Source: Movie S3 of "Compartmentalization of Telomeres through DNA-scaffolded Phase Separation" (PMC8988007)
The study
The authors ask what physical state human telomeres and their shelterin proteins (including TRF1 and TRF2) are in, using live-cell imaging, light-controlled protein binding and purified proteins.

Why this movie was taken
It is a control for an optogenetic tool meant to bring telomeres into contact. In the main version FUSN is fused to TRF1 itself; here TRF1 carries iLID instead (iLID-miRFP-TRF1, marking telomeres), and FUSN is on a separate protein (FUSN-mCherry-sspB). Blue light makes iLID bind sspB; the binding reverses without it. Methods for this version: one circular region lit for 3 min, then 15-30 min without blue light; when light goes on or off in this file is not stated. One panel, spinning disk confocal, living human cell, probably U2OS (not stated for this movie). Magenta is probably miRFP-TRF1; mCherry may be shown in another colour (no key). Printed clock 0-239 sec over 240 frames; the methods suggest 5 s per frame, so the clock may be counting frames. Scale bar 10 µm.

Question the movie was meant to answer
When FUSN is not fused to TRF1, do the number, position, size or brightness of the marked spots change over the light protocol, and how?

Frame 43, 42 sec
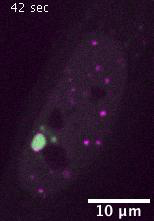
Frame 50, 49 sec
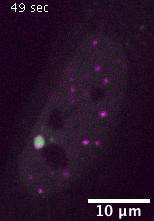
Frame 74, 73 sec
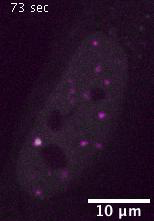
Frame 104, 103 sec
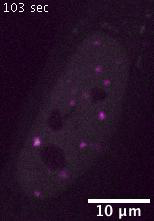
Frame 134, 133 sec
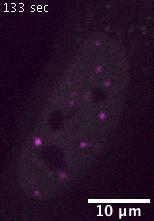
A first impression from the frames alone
Dissolving FUSN droplet reels two telomeres into one focus that outlasts the droplet. Seen: the pair starts as two foci about 1.3 µm apart. TRF1-rich ends about 1.9 µm apart in the shared body at clock 42 close to one unresolved focus by about 59, and it stays single to 239, long after FUSN matches unlit telomeres. The final focus lies close to the midpoint of the two starting positions, allowing for nuclear drift. That fits both arrays moving inward better than one leaving the plane. Inference: capillary force from a shrinking droplet, acting on chromatin-anchored arrays at its surface, draws them together during dissolution rather than growth. Residual TRF1 contact or slow chromatin relaxation then holds them. Reversible recruitment would thus leave an irreversible change in position over this time.

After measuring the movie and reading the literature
Shrinking artificial droplet pulls two telomeres together
In the one cell filmed, two chromosome ends stuck to opposite sides of a light-made protein droplet were drawn into one spot as the droplet shrank and stayed one spot to the end of the movie, which is the result the authors made the movie to show.

The decisive test for true fusion, a z-stack, is absent from this movie, and only one lit pair in one cell was filmed. Within that limit the observation holds.

The pair starts as two spots 1.2-1.3 µm apart. Each gathers FUSN, the droplets fuse, and the telomeres sit as TRF1-rich caps at opposite ends. With the mCherry contribution removed, the caps are 2.3-2.5 µm apart until clock 45, then close to 0.8 µm at 60 and below 0.5 µm at 63, while bright droplet area falls about fivefold. Over the same interval, 28 of 28 distances among eight unlit telomeres change by no more than 0.31 µm. The pair then remains one line to frame 240.

Loss of one telomere from focus is unlikely. The spot lies within about 1.2 pixels of the drift-corrected midpoint. Its flux is 0.75 of the starting pair at frame 236, whereas a single survivor should give about 0.3 and at most 0.47. Movie S1 shows what that artefact looks like: a partner dims and reappears beside a stationary spot.

Several measurements pull the other way. Unlit telomeres fade unevenly, from 0.35 to 0.78, so additivity is loose and the corrected total of 1.1-1.5 is above simple addition. The late focus is elongated and is fitted better by two centres about 0.5-0.65 µm apart. FUSN stays above the unlit level until about clock 180. Fusion, contact and residual FUSN holding cannot be separated here.

In Movie S2, where FUSN is fused to TRF1, one of two pairs joins and stays joined, with flux 0.95-1.10 of the sum; the other closes partly and reopens. So pulling does not guarantee joining. The first reader's geometry and timing are right. Capillary force is a good inference, not a measurement, and 'irreversible' is wider than the movie allows.

None of this is new. The paper says surface tension of the shrinking droplet pulls telomeres together until they coalesce and stay single for at least 8 minutes. It reports 10 of 13 successes with this construct and describes this movie accordingly. Figure 1 and legends S1E-J give kymographs, 3D views, additivity and failures; the S1 image could not be opened. Figure 2 has no telomere merging. What remains is a footnote: in this pair the spots become unresolved before FUSN is gone, while the legend places merging after complete dissolution.

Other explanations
Likelihoods below are for separate questions and need not sum to 1.
1. One telomere left the focal plane. Predicts a focus at one starting site, lost flux and possible return. Against: midpoint and flux. In S1 the right-hand pair does look single at intervals because the partner dims, then it reappears at the same side (frames 297, 445), so this artefact exists and looks different. About 4%.
2. One above the other in z. Not excludable in this movie. The paper shows xy/xz views as one spot for the main construct (Figure 1F) and lists xy/yz views for this construct (legend S1J, image not seen). About 5%.
3. Touching but not fused. For: two-Gaussian fits of 0.5-0.65 µm and elongation. Against: unlit telomeres also broaden as the movie fades. About 40%.
4. Residual FUSN holds the pair. For: excess green to about clock 180. Against: still single when green matches unlit near clock 236. About 20% as main holder during that stretch.
5. Slow chromatin relaxation with no bond. Against: S2 right reopened within its movie. Not testable here. About 15%.
6. mCherry in the magenta display mimics the ends. Against: two subtraction factors give the same converging caps. About 3%.

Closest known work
PMC8988007, the source, opened: same event, mechanism, persistence, count and 3D views. Nothing in the finding is left as new.
PMC12952762, OptoLoop, opened: light-driven CRY2-dCas9 brings repetitive loci together. Same: optogenetic contact between genomic sites. Differs: direct oligomerisation, no dissolving droplet, no telomere pair. Its reference list names Strom et al. 2024 (Cell), 'Condensate interfacial forces reposition DNA loci and probe chromatin viscoelasticity', whose title covers the same mechanism; not opened.
PMC8613291, not opened: simulation of chromatin slowing nucleolar coalescence.
Shin et al. 2018, cited by the source for chromatin constraints: not opened and not returned by a check.

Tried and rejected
Rejected: loss of one telomere from focus; spliced frames; nuclear drift (affine map on seven telomeres); general contraction (28 unlit distances); saturation as cause of the closing (no clipping at frame 46 or later in the frames checked); bleed-through as sole source of the caps.
Undecided: elongation of the late focus; exact additivity, because unlit telomeres fade unevenly. In S2 the unlit neighbour also varies, from 25,843 to 9,553 and back to about 20,400 units, so the S2 ratio of about 1 is not bleach-corrected either.
Not testable: irreversibility beyond frame 240; capillary force. Searches 11, 12, 18, 19, 21, 22 returned no closer paper than the source.

